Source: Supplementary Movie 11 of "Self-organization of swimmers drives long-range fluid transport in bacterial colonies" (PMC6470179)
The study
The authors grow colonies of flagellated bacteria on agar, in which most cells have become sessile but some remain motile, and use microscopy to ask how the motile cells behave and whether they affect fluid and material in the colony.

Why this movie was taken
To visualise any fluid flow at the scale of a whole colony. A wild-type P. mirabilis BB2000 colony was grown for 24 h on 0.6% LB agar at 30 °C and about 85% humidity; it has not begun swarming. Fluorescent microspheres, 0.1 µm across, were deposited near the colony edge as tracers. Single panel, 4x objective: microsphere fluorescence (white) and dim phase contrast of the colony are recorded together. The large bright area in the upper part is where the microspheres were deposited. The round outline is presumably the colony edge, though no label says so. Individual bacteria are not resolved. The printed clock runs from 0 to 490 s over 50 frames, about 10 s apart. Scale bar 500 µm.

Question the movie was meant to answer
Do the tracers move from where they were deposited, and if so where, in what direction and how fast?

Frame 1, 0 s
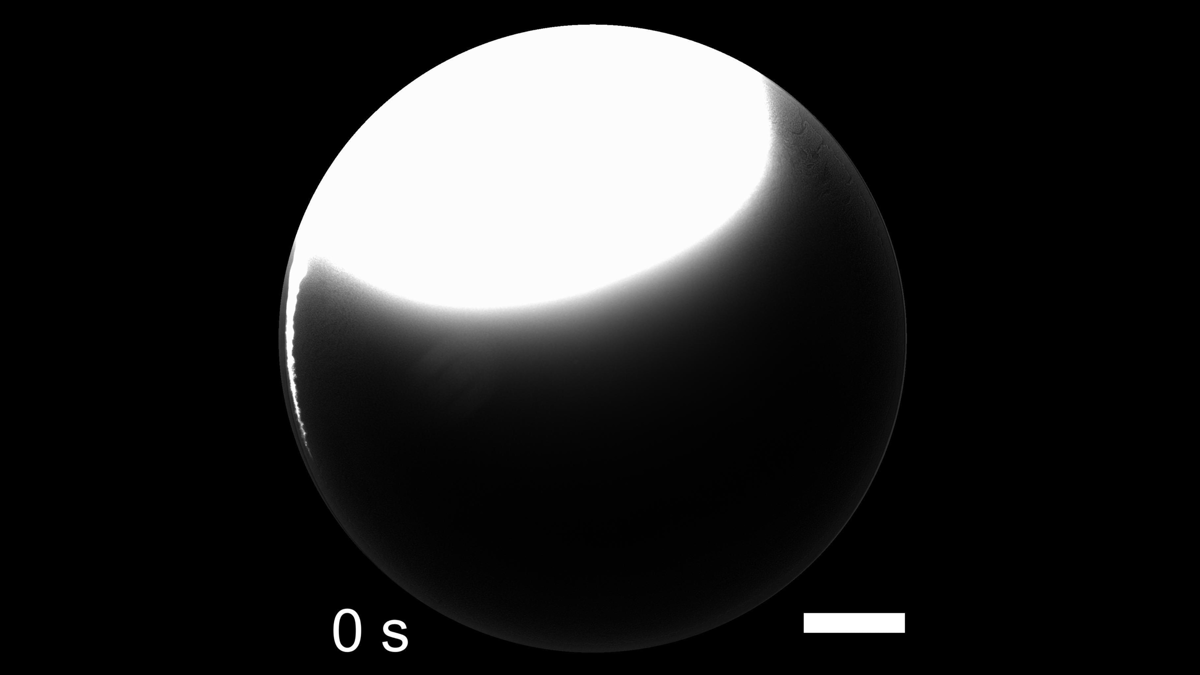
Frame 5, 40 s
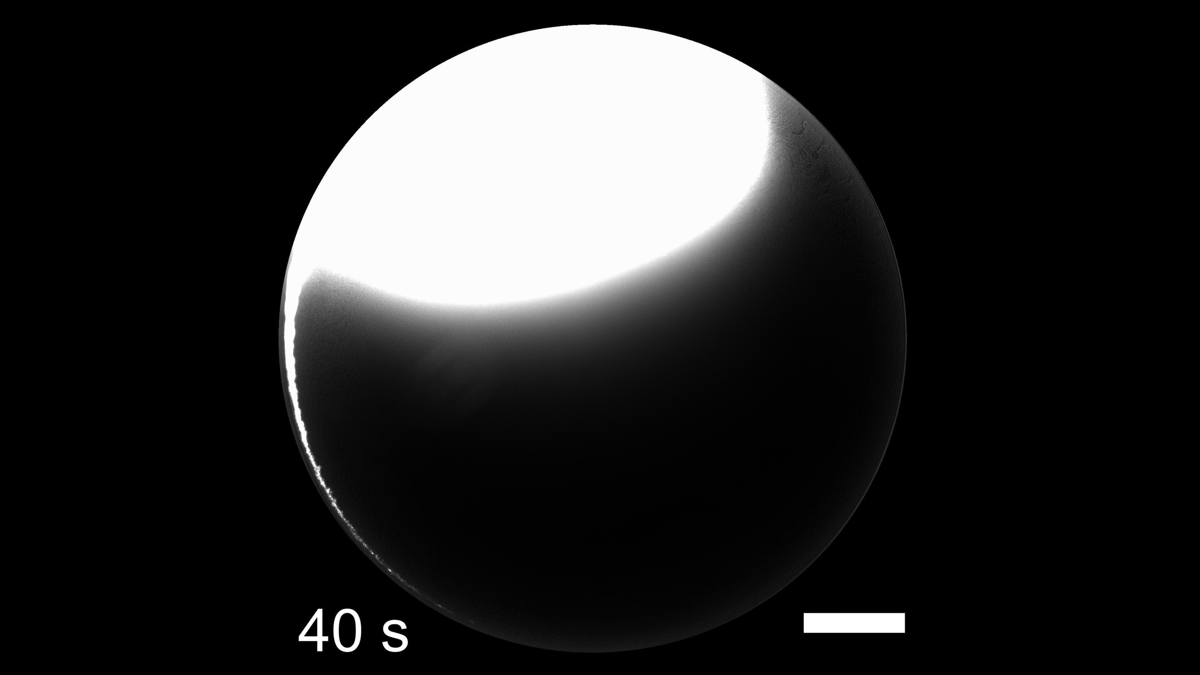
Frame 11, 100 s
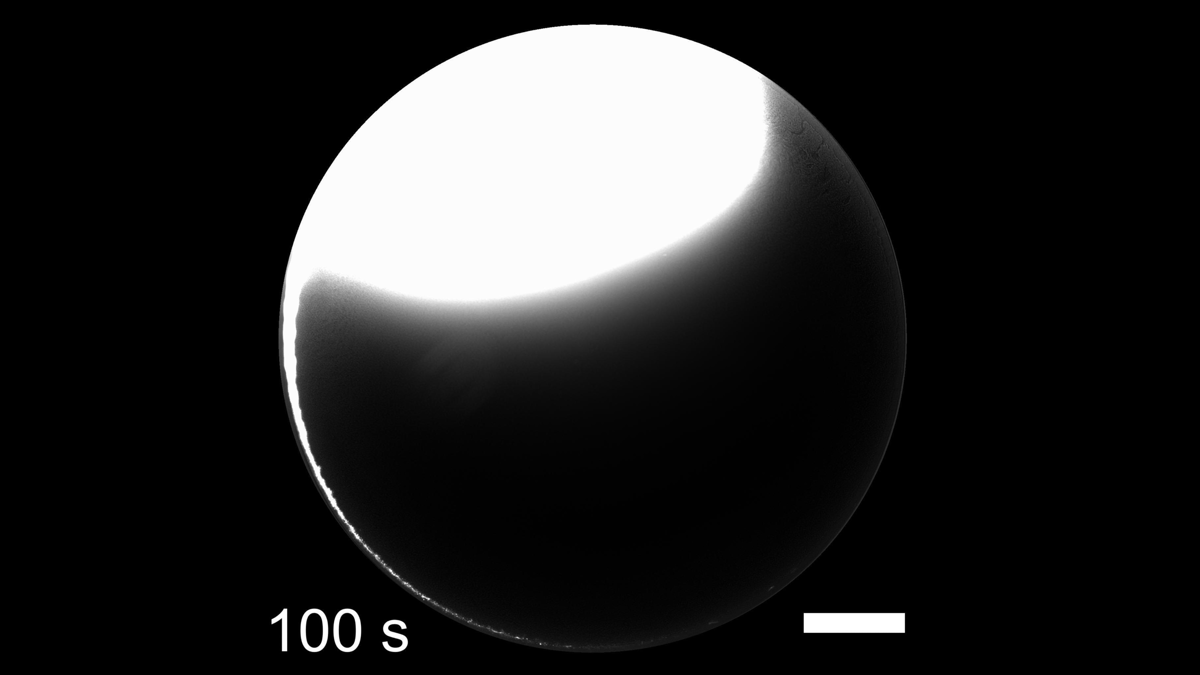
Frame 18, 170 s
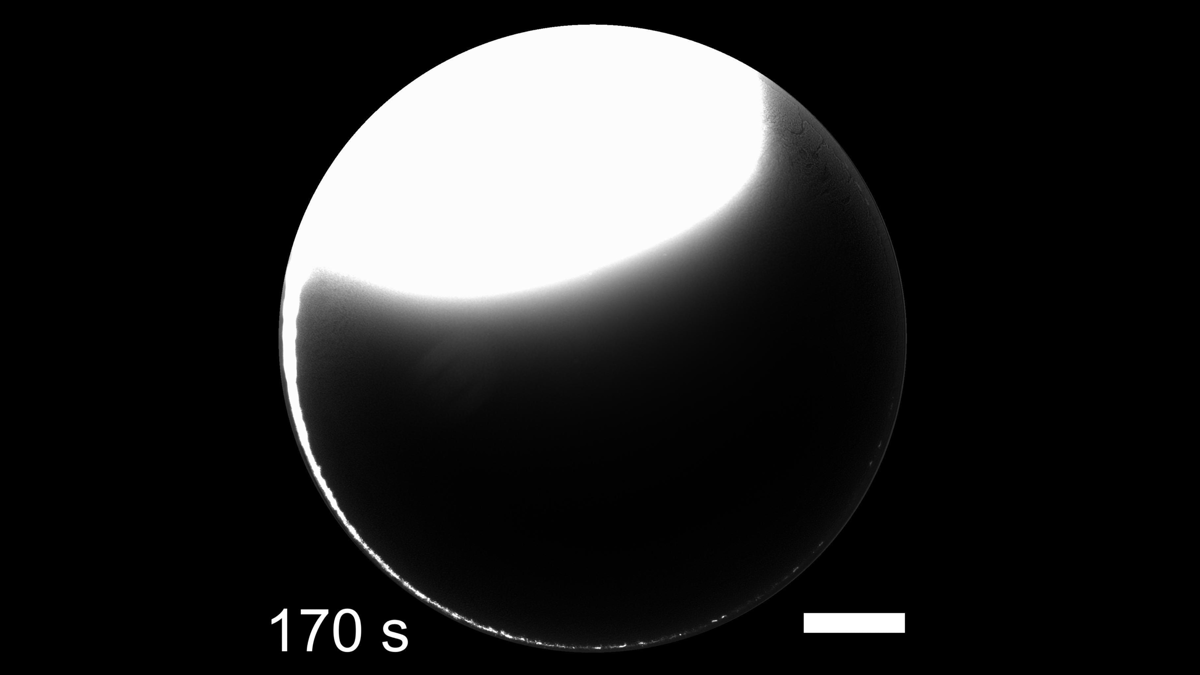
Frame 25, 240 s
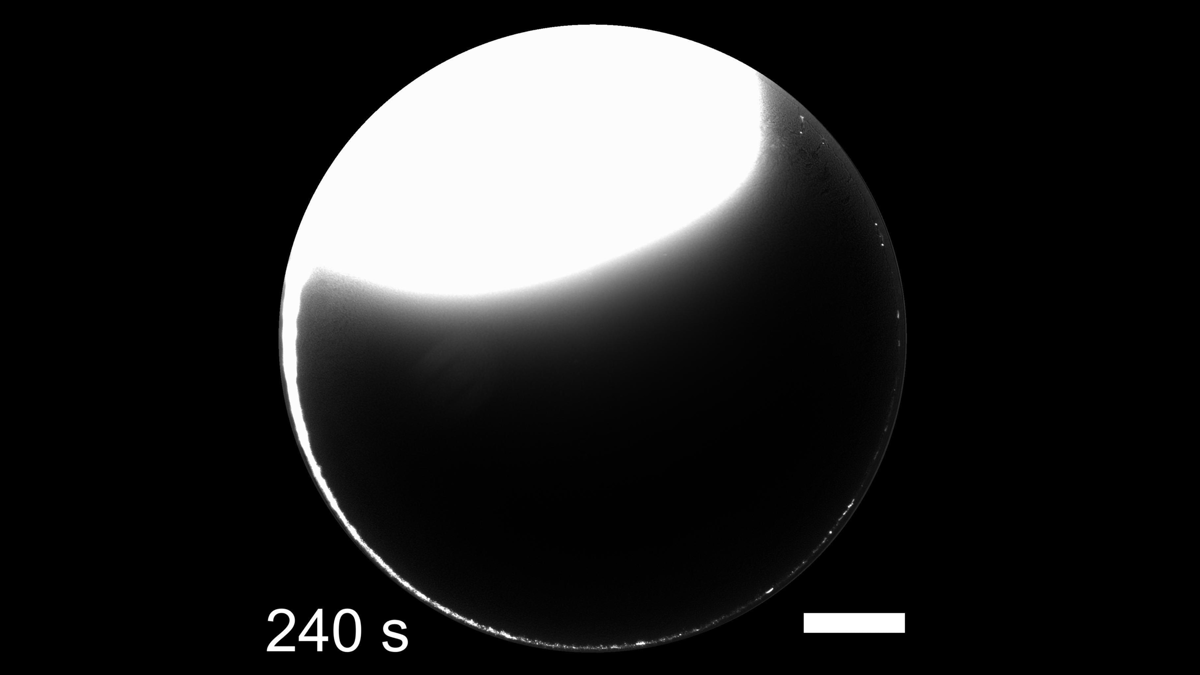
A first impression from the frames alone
A one-way, millimetre-scale fluid current runs around the rim of a mostly sessile colony. Passive 0.1 µm beads leave only the counterclockwise end of the deposit. They follow the curved edge for over 5 mm at roughly 30 µm/s, without reversal or visible fatigue for 490 s. Diffusion would give only tens of micrometres. Tilt or plate drift cannot follow a closed curve, and a push from the deposit should decay with distance. The likely explanation is that motile cells all along the edge add their flagellar pushes in one rotational sense, so a largely immobile colony has an organised long-range transport system at its margin. The cells are unresolved, so the motor is inferred.

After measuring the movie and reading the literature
Fluid circles a bacterial colony's edge one way
In this one filmed colony, tiny beads are carried one way around the rim for more than five millimetres at about 30 micrometres per second, which is what the source paper itself reports; re-measurement adds that the beads slow by roughly a quarter over most of the measured route during the eight-minute film.

Limits first: this is one colony, its cells are unresolved, and no non-motile colony was filmed with tracers, so the motor cannot be tested in this movie.

The colony is a disc about 3.1 mm across, its upper part flooded with beads. From the counterclockwise end of that deposit, beads travel along a lane roughly 30 µm inside the rim. The leading beads cover 5.45 mm of arc in 180 s at 28.9±0.5 µm/s, with no decay over distance. Frame matching gives a forward peak in 6 of 6 windows. Spot links run 147 forward to 39 backward, and shuffled frames give about 28 each way, so the backward ones are chance. No beads were seen leaving the other end, little moves in the outermost 12 µm, and almost nothing deeper than 80 µm. Drift is under one pixel. The observation is real.

The reader's motor, rim cells pushing in one rotational sense, is broadly right but misses the geometry. In Movie 1 the outermost cells move clockwise at about 34 µm/s, opposite to the beads. The paper explains that this outer ring drives a counterclockwise flow in an adjacent inner ring whose own cells swim both ways. Stopping outer-ring motility with light piles beads up locally and starves the lane downstream.

Three parts of the description need limits. First, the beads do tire: median speed falls from 32-34 to 25-27 µm/s in 3 of 5 overlapping sectors, weakly in a fourth, and not significantly nearest the deposit. The fall holds at all four depths and with bright spots clipped, although the moving beads also shift about 5 µm outward. Second, 48-60% of the late bead signal persists in place against 13-27% by chance, fitting the authors' remark that beads stick to cells. Third, beads reaching the deposit's far end collect inward along cracks, and a full circuit is hidden by glare. Inward conduits are in the paper.

The source paper reports the central finding in its abstract, text and Fig. 4a-d, made from this very movie, with the same direction and speed; dextran repeats it. The main claim is therefore not new. Only the slowing was not found there, where the flow is called constant and stable. Whether the fluid slows, and whether bead load, light or changed bead sampling is responsible, is untested. Sparse tracers added late to an unloaded colony under low light, with rim-cell speed measured together, would decide it.

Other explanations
1. Plate or stage drift, or clock fault: excluded. Drift at most 0.7 px and beads follow a circle. About 1%.

2. Push from the deposited drop (spreading, surface-tension or pressure flow): should leave both ends and decay with distance. No spots at the clockwise side through 150 s; front does not slow with distance. May contribute near the deposit, where the lane is wide. About 2% as main cause.

3. Evaporation or osmotic flow: gives no handedness; lid kept on; local light-stopping argues against. About 2%. No non-motile tracer control was found in the passages read, and none could be run here.

4. Beads carried on inner-ring cells rather than by fluid: beads do stick to cells, but those cells swim both ways and ~10 nm dextran also goes CCW. Under 5% as main cause; likely for stuck spots.

5. For the slowing: (a) bead loading or sticking, about 40%; (b) light damage or flagellar speed drift, about 25%; (c) changed sampling of beads, about 25%; (d) other, about 10%. Against the simplest forms of (c): the fall is in all four depth bands and persists with bright spots clipped. For (c): moving beads shift 5-6 µm outward. Against (a): the sector nearest the deposit tested, 80-110°, shows no significant trend.

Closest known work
Nearest: PMC6470179 (opened; the source): same colony, movie, direction, speed, mechanism. Left as new: only the late bead slowing, in one colony, without a cause.

PMC9633063 (opened, passages): P. aeruginosa canals, transient cell speeds to 450 µm/s; cites the source work as flagella-driven transport. Differs in species and geometry, and focuses on non-flagellated colonies.

PMC4613199 (opened, passages): fluorescent-bead flow maps in B. subtilis swarms, mean 6.7 µm/s, vortices rather than a rim current. It does report flow speed fluctuating with time, so time-varying colony flow in general is known.

PMC6881698 (search opening only): nanorod tracers above swarms, long-distance transport; not described there as a rim lane.

Wu et al. 2011 (not opened; as described by the source): CW edge flow ~10 µm/s in expanding swarms, <1 min, up to ~500 µm.

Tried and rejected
First front finder locked onto a fixed feature at 168°; replaced with early-frame baseline subtraction. Lane intensity beyond about 200° is confounded by the falling halo of the deposit (negative values); retention there not interpreted. Sector speeds at 195-215° before 200 s (14.5-17.9 µm/s) are noise, r<=0.25. One late peak of 8.7 µm/s at 60-80° comes from a near-saturated sector and was not used. Immobile share without a null overstated retention; a scrambled null was added and the 80% figure withdrawn. The 'bright spots only' slowing test failed in its first window (undefined correlation); later windows still fall. Movie 12 speed could not be measured at 1 s spacing. The ~9% shrinkage of the saturated area was not pursued; fading, drying or bead loss would all do it.

